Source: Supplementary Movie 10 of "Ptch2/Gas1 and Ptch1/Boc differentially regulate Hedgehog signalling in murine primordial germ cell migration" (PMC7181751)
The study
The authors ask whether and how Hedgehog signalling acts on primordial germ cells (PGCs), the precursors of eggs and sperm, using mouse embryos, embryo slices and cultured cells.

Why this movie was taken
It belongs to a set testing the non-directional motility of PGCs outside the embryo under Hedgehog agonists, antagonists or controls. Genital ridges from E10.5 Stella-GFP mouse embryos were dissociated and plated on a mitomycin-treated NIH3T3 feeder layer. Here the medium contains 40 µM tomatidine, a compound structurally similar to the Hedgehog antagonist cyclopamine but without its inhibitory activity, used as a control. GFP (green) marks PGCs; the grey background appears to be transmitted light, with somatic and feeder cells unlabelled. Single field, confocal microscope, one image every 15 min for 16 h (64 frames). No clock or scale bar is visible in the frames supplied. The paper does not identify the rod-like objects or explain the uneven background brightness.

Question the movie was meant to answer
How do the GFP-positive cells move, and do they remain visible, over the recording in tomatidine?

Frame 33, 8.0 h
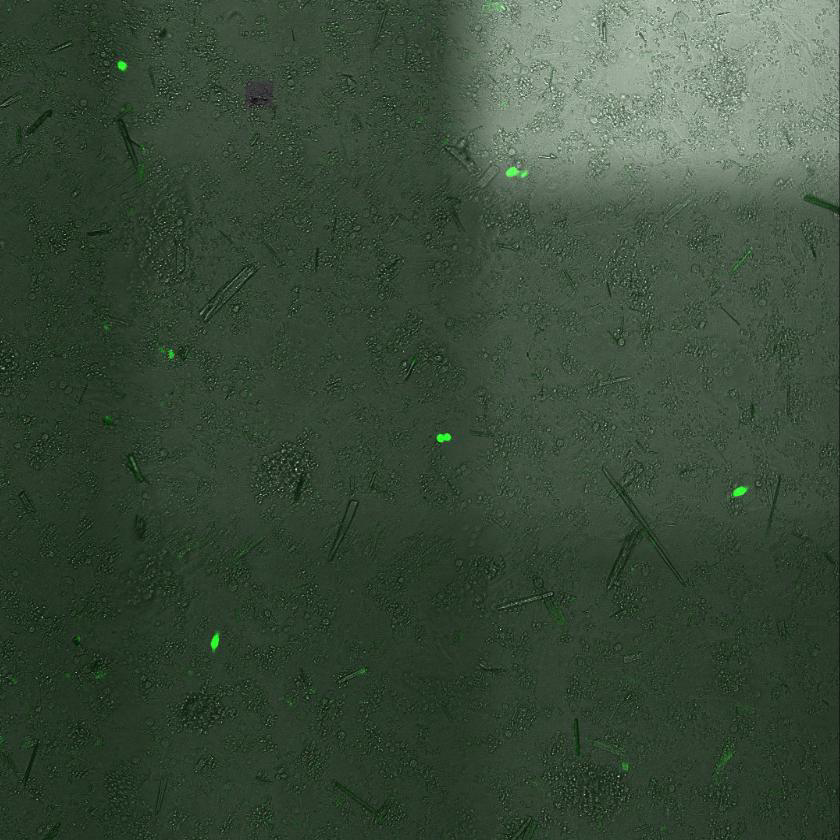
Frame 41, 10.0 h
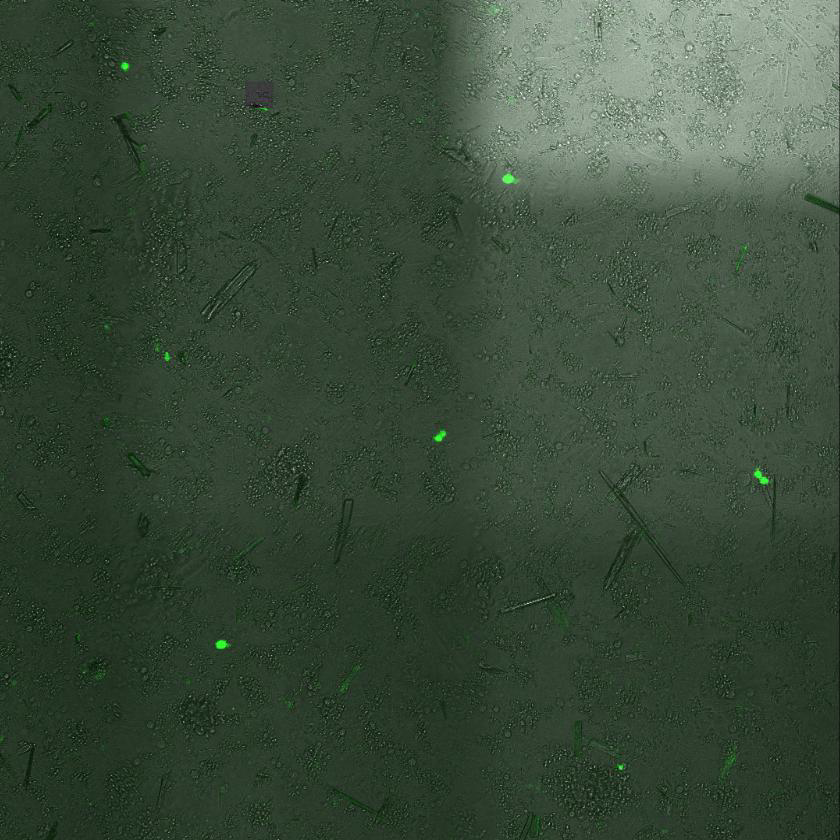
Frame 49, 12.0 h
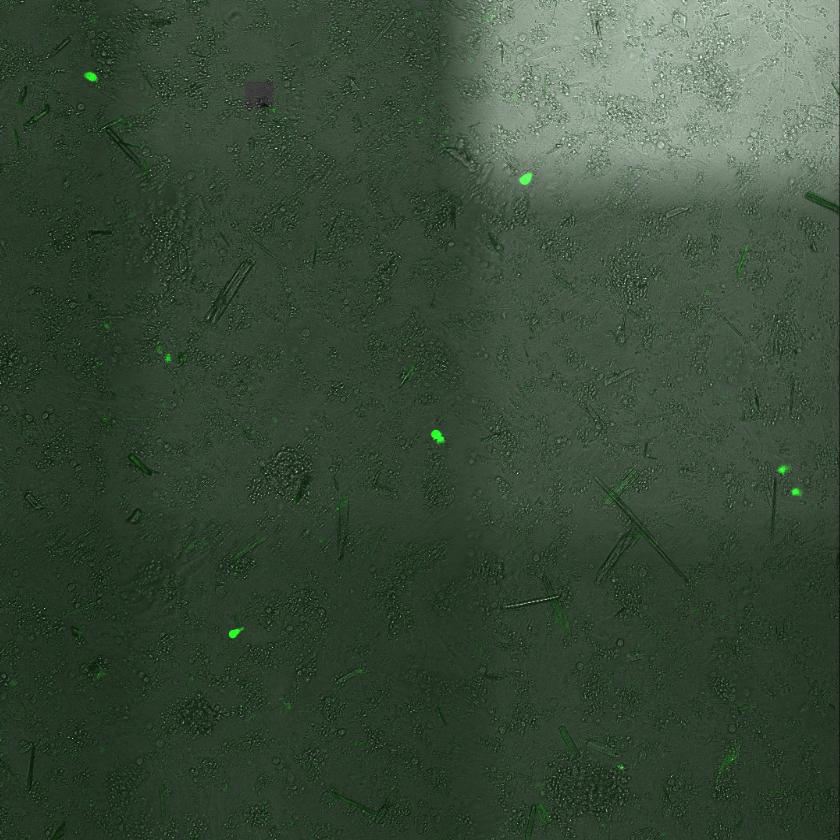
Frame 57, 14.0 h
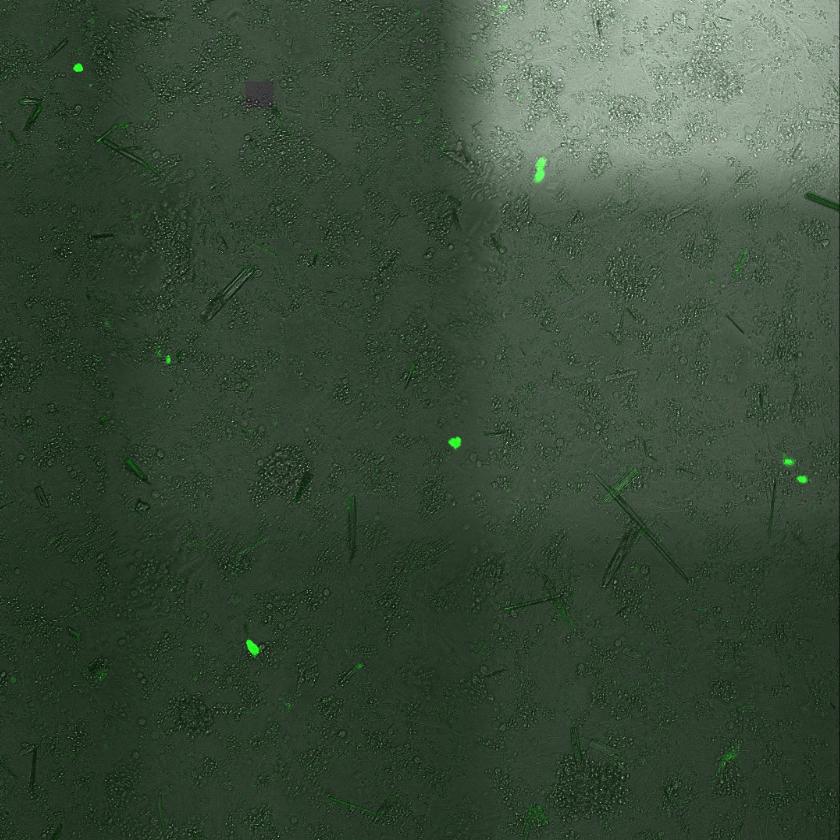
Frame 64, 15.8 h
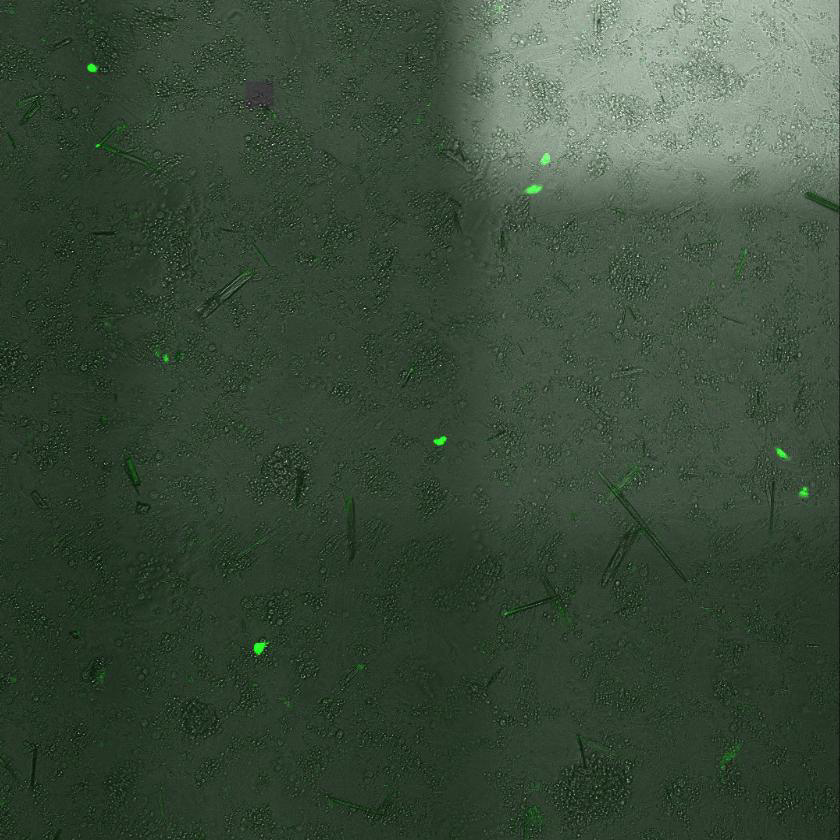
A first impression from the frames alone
A PGC that looks divided becomes a single knobbly body again, as if cytokinesis failed or reversed. Seen: the rounded central PGC becomes two similar, touching bodies by 7.8-8.0 h. They stay paired and swivel through about 11.5 h, look unequal at 12.0 h, put out several lobes at 12.5-13.5 h, and end as one compact, travelling body by 15.2-15.8 h. The right-hand and upper central lineages instead open a clear gap. Inference: the furrow may have regressed to leave a binucleate cell, the daughters may have stayed joined by a bridge and stacked on each other, or one cell blebbed strongly for hours. Germ cells later form bridged cysts, so an early stable bridge would be interesting. The final body looks no larger than the original, which does not by itself favour fusion.

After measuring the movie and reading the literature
Split germ cells often become one body again
In culture, 7 of 11 mouse germ-cell precursors seen as two bodies later looked like one body again, and one of those seven parted again, so a single outline does not show that division failed.

Whether the sisters fused, stayed bridged or only overlapped cannot be tested: there is no nuclear or membrane label and no z-stack.

What is seen is clear. The central germ cell, a disc for seven hours, pinches into two nearly equal bodies at frames 31-36. Its waist narrows to about 2 px and the signal there dips to 0.42 of peak, but no gap opens. The waist widens again, the halves become unequal, lobes and arms appear, and one compact body remains at frames 61-64. Two neighbours pinch alike and part.

I corrected one error. My first scan called Movies 5 and 9 negative because it missed touching pairs. Tracked crops show pair-to-one events in both. Over six movies I count 11 paired lineages: 7 become one outline and 4 part or stay apart. Two ambiguous cells are left out. Events occur in every condition, but with one or two per field no drug comparison is possible.

Three cases limit what a single outline means. In Movie 6 one disc of 114-179 px later became two bodies 86 px apart. In Movies 7 and 8 bodies separated by a resolved gap came back together, which regression of an open furrow does not explain unless a fine tether joined them. In Movie 9 a disc smaller than the pair later covered about twice its area without a second pinch seen; a stack spreading out fits, but so does flattening.

Several results go against my reading. Six of seven reunited outlines never parted. The central pair never showed a gap. Its final area and radius are close to one daughter, so one sister may have been lost or left focus; another Movie 6 body also ends small. The lower-right cell of the same movie shows a second body that vanishes within 15-30 minutes and returns, so blebs or quickly reversed pinches can mimic a pair.

For the central cell I therefore put attached, overlapping sisters at 52%, furrow regression at 22%, loss of a sister at 14% and blebbing alone at 12%.

The source paper plots only speed and distance in this assay (Fig. 2d; Supplementary Fig. 2D), and I found no mention of pairs. Incomplete cytokinesis from E10.5, bridged sisters drawn into rosettes and reversible aggregation are known. New, to my search, is watching dispersed pairs become one outline and once part again. Histone and membrane reporters with z-stacks would decide it.

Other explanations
1) Furrow regression to a binucleate cell, about 22%. For: no gap ever opened in the central cell; neck recovers from 2.2 to over 7 px; larger lobe nearly regains parent radius; 6 of 7 outlines stay single. Against: Movie 6 re-parting (though a binucleate cell could be pulled apart), gaps in Movies 7 and 8, small final area. 
2) One sister lost, dying or out of focus, about 14%. For: final area, radius and signal are near one daughter; Movie 6 centre also ends small (82-99 px); two other PGCs in this movie fade. Against: no shed bright fragment seen. 
3) One cell with a large bleb throughout, about 12%. For: the lower-right PGC of this movie shows a second body at frames 2-3 (dip 0.26), one disc at 4, two lobes at 5-6, one disc at 7-9, so a transient second body can be mimicked or quickly reversed. Against: the central pair is equal and lasts about ten frames after rounding.

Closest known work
Nearest: PMC8249907 (opened): mouse PGCs divide with incomplete cytokinesis from E10.5 and sisters stay bridged; about half of early bridges lack TEX14; Tex14 mutants form syncytia. Same stage and joined sisters; differs in being fixed ovary, with no followed pair. 
PMC12978699 (opened): cysts from E10.5, rosettes that bring bridged cells closer, cyst breakage; mainly fixed gonads. 
PMC3188585 (opened): mouse PGC aggregation, reversible with Steel factor, E-cadherin implicated; groups, not sister pairs. 
PMC10465921 (opened): about 7% multinucleated human fetal germ cells, failed cytokinesis or bridges suggested, live imaging proposed. 
PMC9669650 (opened): review of incomplete germline cytokinesis. 
Left as new: following dispersed E10.5 pairs live from two bodies to one outline, and once back to two.

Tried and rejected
GFP total as a cell count: clipped and focus-dependent. The split/merge scan as a negative: it missed touching pairs, including those in Movies 5 and 9. Crop sheets that missed the cells: not used; redone with tracked crops. Area conservation: about the pair's sum or more in Movies 7 and 8, but smaller than the pair at first in Movies 6 lower and 9 and at the end in Movie 10, so it does not settle fusion. Drug effect: not testable, one field and one or two events per condition.

